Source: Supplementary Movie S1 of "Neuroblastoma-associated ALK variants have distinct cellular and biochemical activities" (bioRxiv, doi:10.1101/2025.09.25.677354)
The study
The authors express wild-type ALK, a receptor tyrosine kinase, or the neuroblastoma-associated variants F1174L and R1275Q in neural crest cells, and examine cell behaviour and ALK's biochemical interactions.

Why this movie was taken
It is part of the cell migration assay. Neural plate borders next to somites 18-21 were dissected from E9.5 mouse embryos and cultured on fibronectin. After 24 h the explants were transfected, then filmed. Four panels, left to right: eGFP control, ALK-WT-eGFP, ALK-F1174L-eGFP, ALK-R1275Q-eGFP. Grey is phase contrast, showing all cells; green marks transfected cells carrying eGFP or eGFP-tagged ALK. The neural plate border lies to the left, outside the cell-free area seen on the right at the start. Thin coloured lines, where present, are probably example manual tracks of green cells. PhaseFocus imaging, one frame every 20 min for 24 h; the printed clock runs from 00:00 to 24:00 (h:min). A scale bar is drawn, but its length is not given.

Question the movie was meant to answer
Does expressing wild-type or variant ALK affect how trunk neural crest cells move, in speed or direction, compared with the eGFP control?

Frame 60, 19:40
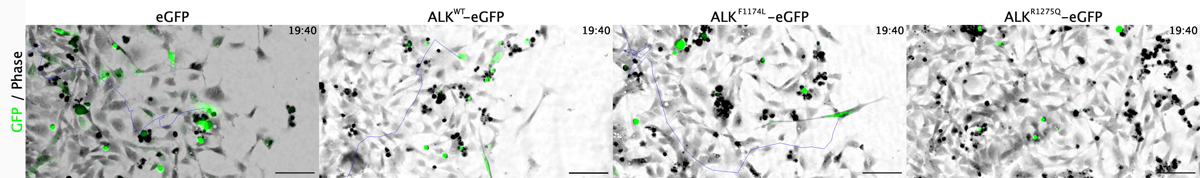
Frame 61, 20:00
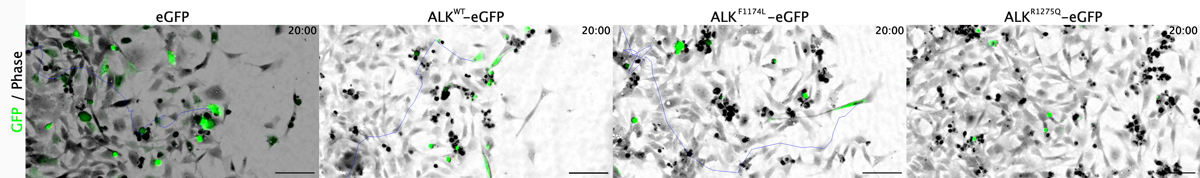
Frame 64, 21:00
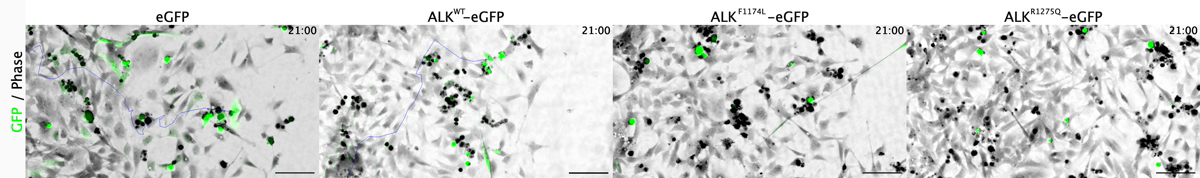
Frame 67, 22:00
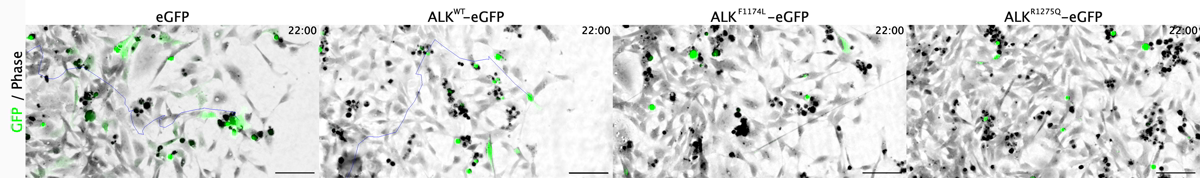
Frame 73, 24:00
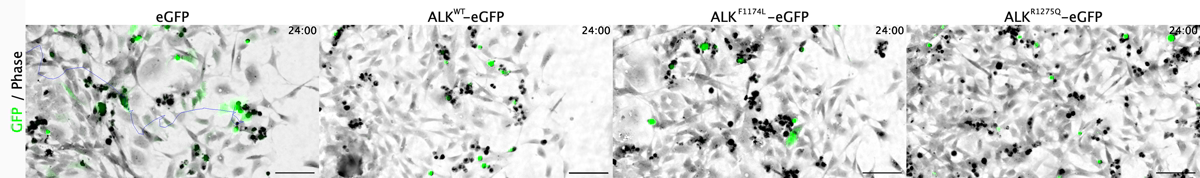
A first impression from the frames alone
F1174L cell reverses along its own long fibre, with a labelled foot at the fibre's inner tip. Seen: a fine labelled process keeps reaching back into the explant after the body leaves at about 21:00; a foot forms at its inner end by 22:40 and a labelled body comes back along its line by 23:00. Inference: a lingering rear adhesion became the new front and stored tension sped the return. A retained fibre could act as a memory of the path and let a cell reverse without rebuilding polarity at random. Identity is very probable but not continuous, since the body was out of view. Link to ALK is unproven.

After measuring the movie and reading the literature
Crest cell reverses along its own long tail
One neural crest cell carrying the cancer-linked ALK F1174L protein moved past the culture's edge while still joined to it by a tail at least 360-450 micrometres long, then came back down that tail, after the paper's example track of it had ended; whether the ALK protein causes this is untested.

No test available here can show why this cell reversed: the fibre was not cut, force and adhesions were not imaged, and the body was out of view at the turn. A count of reversals per condition was attempted and did not show that F1174L is special.

What is seen is one striking event. An F1174L-ALK neural crest cell leaves the explant edge between 19:40 and 20:40 at 2-5 µm/min, trailing a fine process whose inner end stays among explant cells. The process stays visible to the panel edge in every frame from 21:00 to 22:20, at least 360-450 µm long. A line filter found it above all parallel control lines in eight of nine frames, failing in one. At 22:40 a rounded labelled body re-enters near the outer end. Twenty minutes later it is 162 µm further in, within 1 px of the earlier fibre lines; at 22:40 itself it was 8 px off one of them. That first step, 8 µm/min, compares with roughly 1.2 µm/min mean for F1174L read from Figure 2F; later steps are 1-4 µm/min. One fibre joining foot and body makes it very probably the same cell.

The first reader's account of the foot needs changing. It is labelled from about 18:20-19:00 and shifts about 100 µm, partly perhaps with its neighbours, before fanning out. This fits a two-ended cell switching its front. Tension is plausible but unmeasured, and path memory is not supported.

How general is it? Of three bright F1174L cells followed, one returned along a very long fibre, one turned back over a short distance, and one turned about 90 degrees. An automatic test flagged 9 of 33 eGFP, 0 of 5 WT, 2 of 5 F1174L and 0 of 1 R1275Q tracks, but identity swaps and its failure on the target make this no comparison. Long thin processes also occur in unlabelled and eGFP cells, and a WT-ALK body moved along its own new process.

Figure 2E shows this very cell, with its track ending at the field edge at 20:40, before the return. Whether the return was tracked is not stated. The nearest opened paper, PMC8257581, has cells reversing over their own substrate footprints; what is left as new is one return along a retained attached fibre. Next: wider fields, and blinded hand counts of end-swaps per cell-hour in all four conditions.

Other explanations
1. Different labelled cell entering on the fibre, about 5%. For: body unseen for about 80-100 min. Against: continuous fibre, near-collinearity at 23:00, labelled foot at its end.
2. Elastic recoil alone after the outer front lets go, about 25%. For: near-straight fibre, fast first step. Against: foot moves and fans out, and travel continues for an hour.
3. Contact or repulsion, or stress, outside the field triggers the turn, about 30% as trigger, compatible with the main reading. For: body is rounded and beside dark debris at re-entry (frame 69). Unseen.
4. Caused specifically by F1174L: cannot tell, about 12-15%. For: paper's fixed cells have longer protrusions. Against: an automatic centroid test flagged reversals in 9 of 33 eGFP tracks, 0 of 5 WT, 2 of 5 F1174L and 0 of 1 R1275Q tracks. That test is not a valid comparison: crowded eGFP tracks swap identity, and it split the target cell at its gap and so missed its return. Long thin processes also occur in unlabelled cells and in an eGFP cell, and a WT-ALK body moved along a process it had just sent out.
5. Drift or splice, under 2%: neighbours do not jump with the body.

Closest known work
Nearest opened: PMC8257581 (passages). Cells on micropatterns reverse and run back over earlier ground, up to 500 µm amplitude, attributed to substrate footprints. Same: return over the cell's own territory. Differs: footprint on the substrate, not a retained cell process.
PMC6414652 (opened, passages): slingshot migration and, cited there, retraction-induced movement of chick fibroblasts on glass. Same: rapid body jump along an elongated axis. Differs: forward, after trailing-edge failure, deformable fibre matrix.
PMC11790904 (opened, passages): leading-process tension triggers somal translocation in neurons. Differs: forward, neurons.
PMC5859133 (opened, passages): ALK-GSK3 in neural crest, polarity and lamellipodia; no such reversal in passages read.
PMC4552721, PMC5988567 (abstracts only): neural crest contact inhibition and repolarization. PMC7380942, PMC8595366 (abstracts only): front-rear signalling and reversal.
Left as new: one example of a trunk neural crest cell coming back along its own attached fibre of 360-450 µm or more. Ten title-and-abstract searches found no matching report; that is limited.

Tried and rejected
Reversal count per condition: 9/33 eGFP, 0/5 WT, 2/5 F1174L, 0/1 R1275Q tracks flagged; it recovered the top-edge cell, but not the target's return or the early cell's turn, and the other F1174L flag is an early zigzag of another track segment. It neither supports nor excludes specificity. The early F1174L cell as an in-view reversal: demoted to a turn of about 90 degrees. First ridge score: no separation from clutter. GFP continuity along the fibre: not found. Phase correlation fitted poorly (error 0.23-0.32). Block matching near the tip had few matches. Green at x>905 in frames 68-70 belongs to the R1275Q panel.

